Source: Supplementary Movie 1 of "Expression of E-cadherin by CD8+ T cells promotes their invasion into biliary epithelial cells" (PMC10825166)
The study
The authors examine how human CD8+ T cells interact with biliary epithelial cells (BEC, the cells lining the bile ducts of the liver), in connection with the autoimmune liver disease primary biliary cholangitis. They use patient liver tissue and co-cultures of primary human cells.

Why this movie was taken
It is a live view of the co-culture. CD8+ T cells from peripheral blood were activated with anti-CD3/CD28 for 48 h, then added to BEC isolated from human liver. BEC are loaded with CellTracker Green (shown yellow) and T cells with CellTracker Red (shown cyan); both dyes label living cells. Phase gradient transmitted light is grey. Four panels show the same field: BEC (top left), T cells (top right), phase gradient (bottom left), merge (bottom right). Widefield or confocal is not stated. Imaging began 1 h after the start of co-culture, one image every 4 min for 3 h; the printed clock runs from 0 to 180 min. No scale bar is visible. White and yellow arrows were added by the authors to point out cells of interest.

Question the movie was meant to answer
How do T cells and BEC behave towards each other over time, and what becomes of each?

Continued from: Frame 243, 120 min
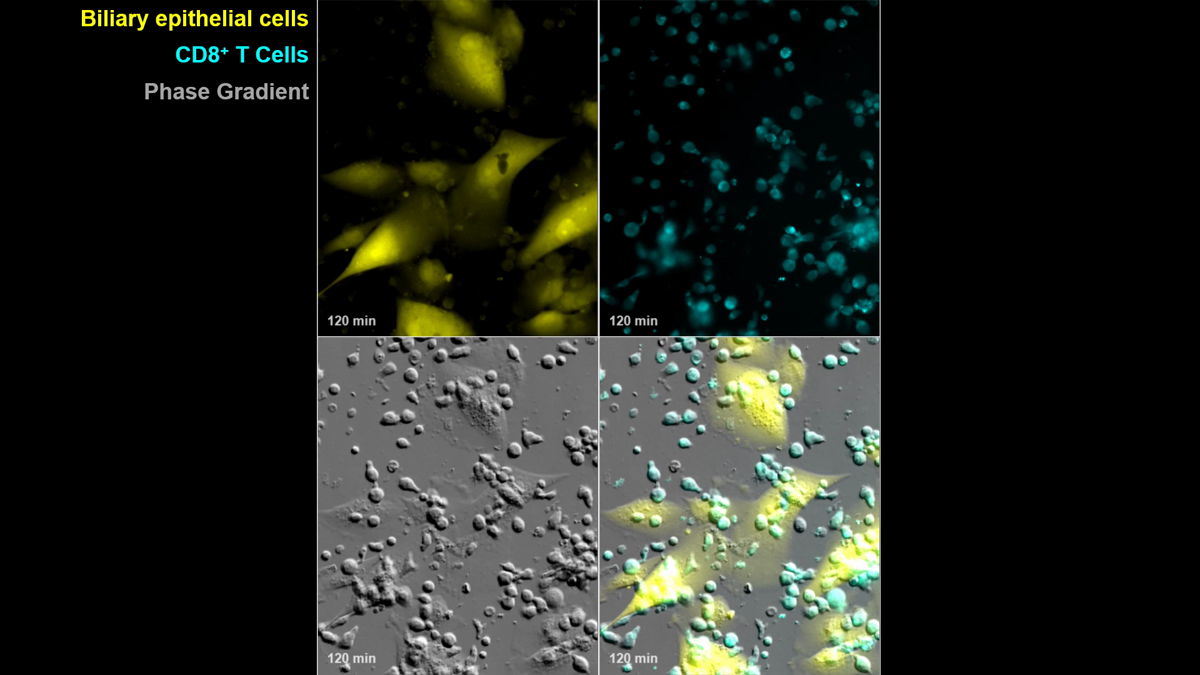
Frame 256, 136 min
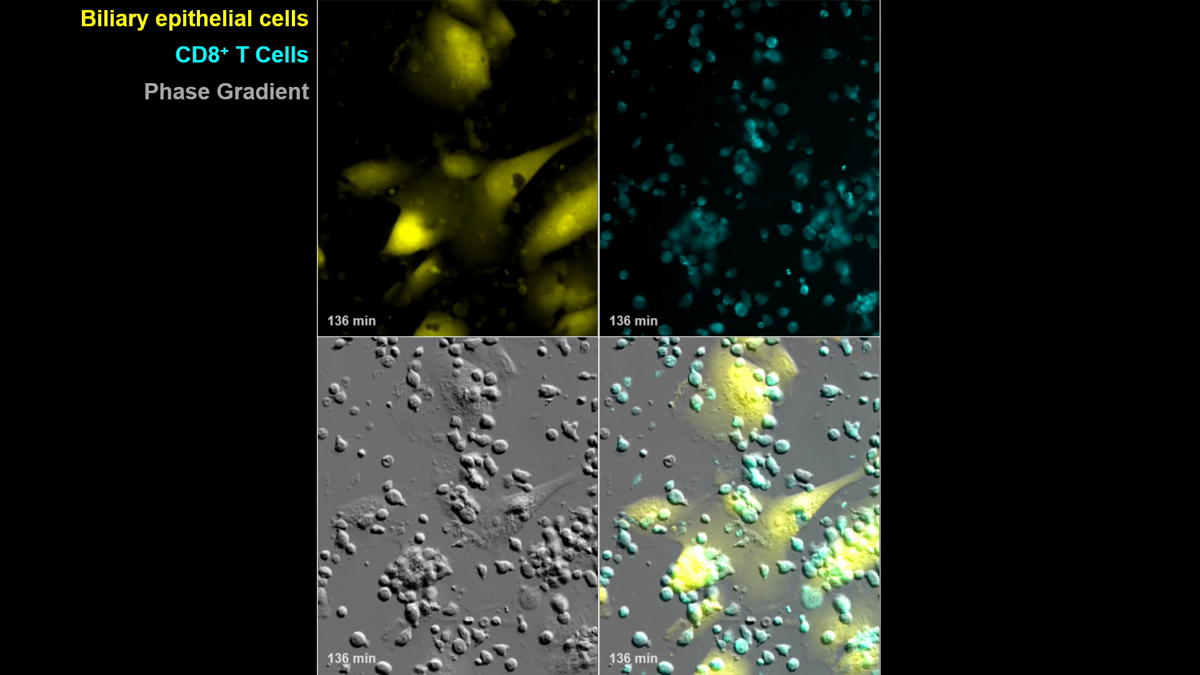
The presumed T cell in the long BEC has moved to its host's edge. The CellTracker Green gap is compact and round at 124–128 min, then turns angular and reaches the flank by 132 min, where it still lies at 136 min, filled with T-cell dye and with little or no dyed rim on its outer side. This could be the start of an exit, but the T cell has not visibly left, and one crawling out from beneath would look similar. The host meanwhile stretches a long process away from its body and keeps its dye.

The large tailed BEC shows small gaps in its body at 124–128 min, then releases its tail by 132 min and becomes compact and bright under a dense T-cell cluster. Actomyosin contraction thickening the cell probably explains the brightness and may hide the gaps, since its lamella toward the long BEC persists.

A swollen, disc-like T cell free on the dish loses about half its CellTracker Red between 132 and 136 min and turns flat and granular, while other T cells keep theirs. Sudden dye loss suggests its membrane ruptured, so this T cell probably died; nothing shows why.

The second BEC shows gaps again from 128 min. A small neighbouring BEC elongates again, so its earlier compaction was reversible.

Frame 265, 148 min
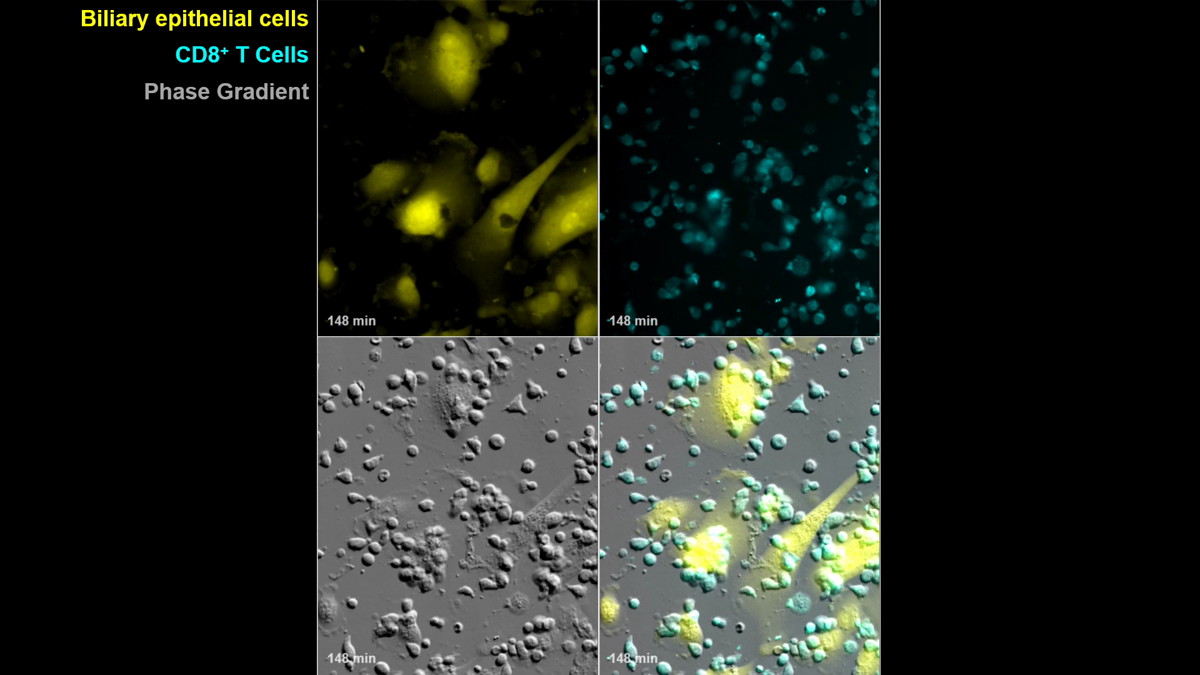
The long BEC has not released its presumed T cell, so my suggestion of a beginning exit is weakened. The CellTracker Green gap becomes oval at 140 min, irregular and open to the flank at 144 min, then more compact and set slightly inward by 148 min. A mobile occupant retained near the edge fits, though crawling beneath the host still does too. The host meanwhile slims and lengthens, keeping its dye.

The large tailed BEC may be acquiring an occupant: an irregular gap becomes clear in its thin lamella by 144 min, with a faint body of the same shape in T-cell dye, then lies against the thick body. In so thin a sheet, a T cell crawling beneath is at least as likely as entry. The BEC's body rounds further by 148 min, failing to respread, yet its lamella advances on another side with a ragged, probably ruffling, edge, arguing against simple collapse. The two hosts' lamellae appear to draw apart.

Several smaller BEC also compact under T cells, keeping dye. The swollen T cell that lost dye by 136 min stays flat, granular and dim, as a ruptured cell would.

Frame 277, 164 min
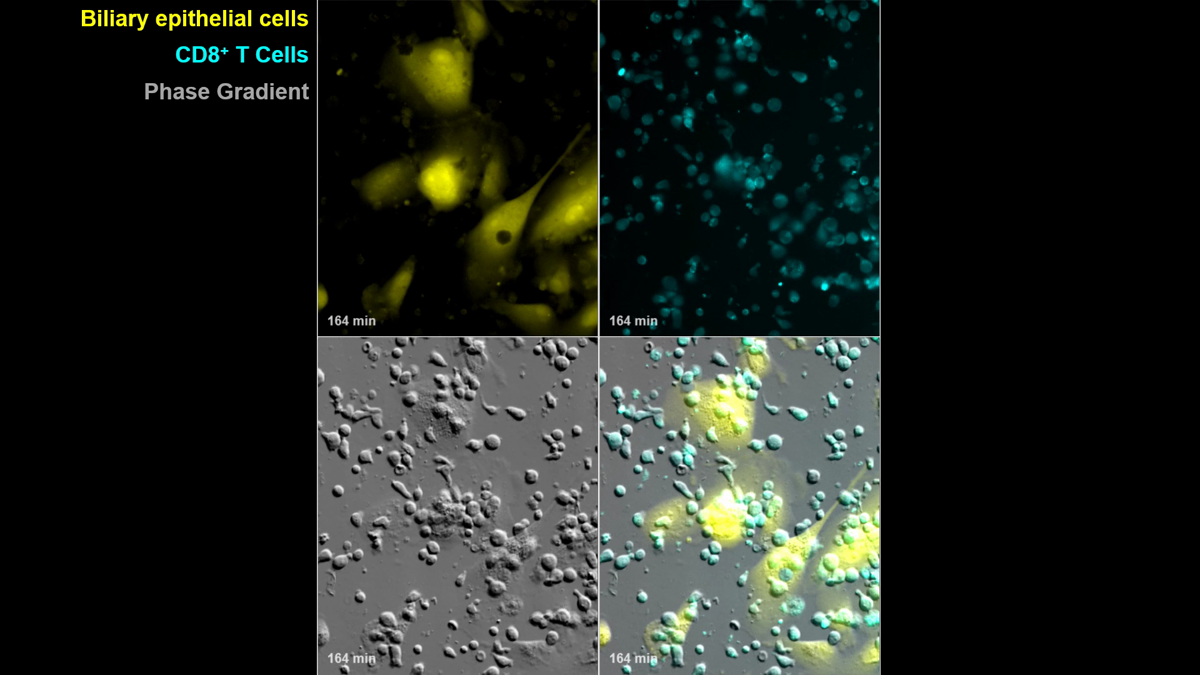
The long BEC has kept its presumed T cell and drawn it back inside, so my earlier suggestion of a beginning exit now looks wrong. The CellTracker Green gap is angular with a pointed projection at 152 min, rounds up while moving inward by 156–160 min, and by 164 min is nearly circular and fully ringed by dyed cytoplasm, with a body carrying T-cell dye within it. The occupant may have stopped crawling, or a tight vacuole may be rounding it; death cannot be judged from shape alone. A position beneath the host remains possible. The host thins its long process but stays spread.

A T cell may now be entering the large upper BEC. That cell spreads broadly, and at 164 min a T-cell-sized gap, containing T-cell dye, appears at its edge, much as one did at the flank of the long BEC at 16 min.

The large tailed BEC briefly becomes angular at 152–156 min, then rounds again. Its gap branches at 152 min, is lost to view at 156 min, and is small and faint at 160–164 min beneath piled T cells, so its case for entry stays weak. Several compacted smaller BEC lengthen, so their contraction under T cells was again reversible, without visible lysis.

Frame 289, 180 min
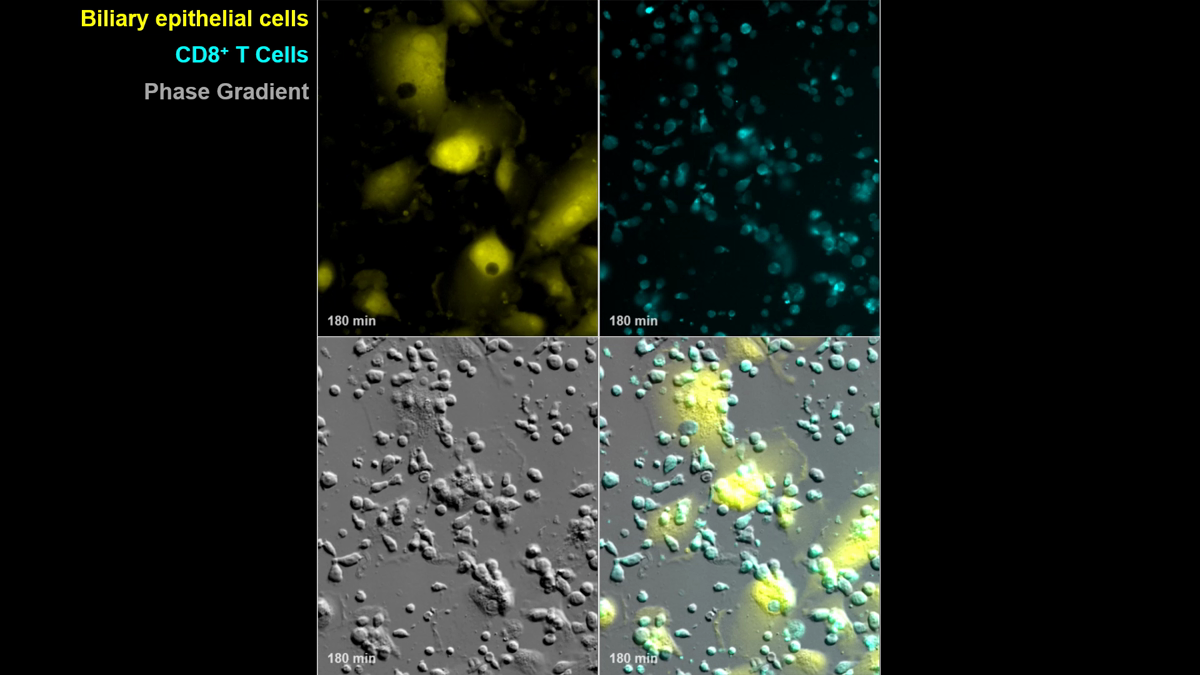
The long BEC ends the movie still carrying its presumed T cell, after more than two and a half hours. By 168 min its process has thinned to a knob-tipped strand, and by 172 min the cell has pulled it in and compacted, probably by rear release and actomyosin contraction, while a broad lamella persists on the opposite side. The CellTracker Green gap travels with the body and stays round, ringed and filled with T-cell dye through this upheaval, which favours an enclosed, now quiescent occupant over one crawling beneath. Whether it is alive is unknown; in other work on mice, autoreactive CD8+ T cells invade hepatocytes and are degraded in lysosomes [PMC7247839].

The large upper BEC has very probably gained an occupant. The gap that appeared at its edge at 164 min lies inside the cell by 168 min, elongates by 172 min and becomes a larger oval ringed by host dye at 176–180 min, with T-cell dye in it throughout. It has moved about three T-cell widths in 12 min, a pace that suits a crawling T cell, inside or beneath.

The large tailed BEC's gap branches again, then shrinks by 180 min. A small BEC rounds and respreads. The BEC in view retain dye, without visible lysis.

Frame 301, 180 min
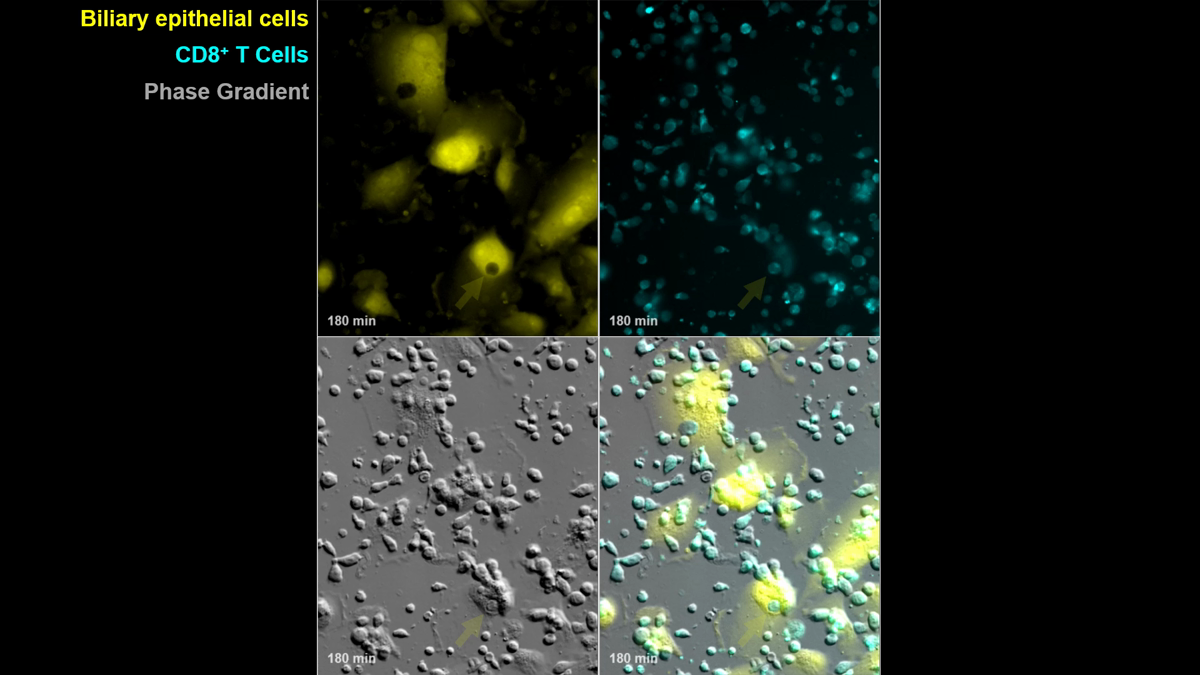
Nothing in the co-culture changes here: the clock stays at 180 min and the same moment is held while the authors' arrow fades in over the long BEC. The arrow marks the occupant followed since 16 min, so the authors evidently regard this cell's fate as the endpoint of interest.

The held view agrees with the earlier identification. A round body carrying CellTracker Red fills the round gap in the host's CellTracker Green, as T-cell dye has done whenever the gap was clear, so this is a T cell rather than an empty vacuole. The two dyes stay apart, suggesting that T cell and BEC cytoplasm have not mixed, as fusion would cause. Retained dye also argues against complete digestion, but it does not prove the T cell is alive, because dye could persist in a corpse sealed in a vacuole. Full enclosure of this cell would still need optical sections or a membrane marker; the authors' confocal stacks of similar co-cultures fixed at 4 h do show T cells enclosed within BEC, with the same kind of gap in CellTracker Green. The host shows no visible lysis.

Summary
Activated CD8+ T cells crawl over and gather on spread biliary epithelial cells (BEC), which respond by remodelling rather than visibly dying. At 0 min T cells abut the flank of one long BEC; the flank is notched at 12 min, a gap in its CellTracker Green holds a T cell by 16 min, and dyed cytoplasm rings it by 24 min. That BEC very probably took up the T cell, although a position beneath it was hard to exclude. The occupant changed shape and position until about 156–160 min, touching the host's flank at 132–144 min without leaving, then stayed round to 180 min. The host meanwhile migrated, freed its tail and spread a lamella (84–92 min), stretched a long process (136–148 min) and retracted it (172 min), carrying the occupant throughout. A second BEC showed changing gaps from 60 min, filled with T-cell dye at 84–116 min, before moving out of view. The large upper BEC gained one at its edge at 164 min that moved inside by 168 min. Other BEC contracted under T cells, and several respread; one rounded BEC split into two (16–24 min). One swollen T cell outside the BEC abruptly lost dye (132–136 min) and probably died.

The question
Partly answered. T cells make both shifting and lasting contacts with BEC, and at least one BEC very probably internalises a T cell and retains it for over two and a half hours, with T-cell dye in the gap from 16 to 180 min; two other BEC probably do the same. BEC stay motile and keep their dye, with no clear lysis among those in view, though some left the field. The occupant's fate is unresolved: its shape changes suggest it was alive for most of the movie, but retained dye cannot show survival at the end. This movie cannot prove complete enclosure, but the authors' confocal stacks of similar co-cultures fixed at 4 h show T cells enclosed within BEC. One field cannot give frequency.

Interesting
The occupant stops changing shape after about 160 min; earlier round spells lasted only some 4–8 min. The compartment may have sealed or matured, or the T cell may have become quiescent or died. Confidence in the change is moderate, in its cause low. Confocal imaging with a BEC membrane marker, LAMP1 and a T-cell caspase reporter would test this.

BEC repeatedly contract under T cells and then respread (24–44 and 148–164 min). This could be sublethal injury with recovery, or ordinary motility. In biopsies of primary biliary cholangitis, lymphocytes inside BEC correlate with BEC apoptosis [PMC6991671], which three hours may be too short to show. BEC-only and resting-T-cell controls, perforin blockade and myosin inhibition would help.

Many T cells lie on BEC, yet few make gaps, so contact alone may be insufficient for entry. In a comparable 3 h co-culture, human hepatocytes took up CD4+ but not CD8+ T cells [PMC7057271], so BEC may differ as hosts. Three-dimensional counts across many fields, with blocking of ICAM-1 or E-cadherin, would test this.

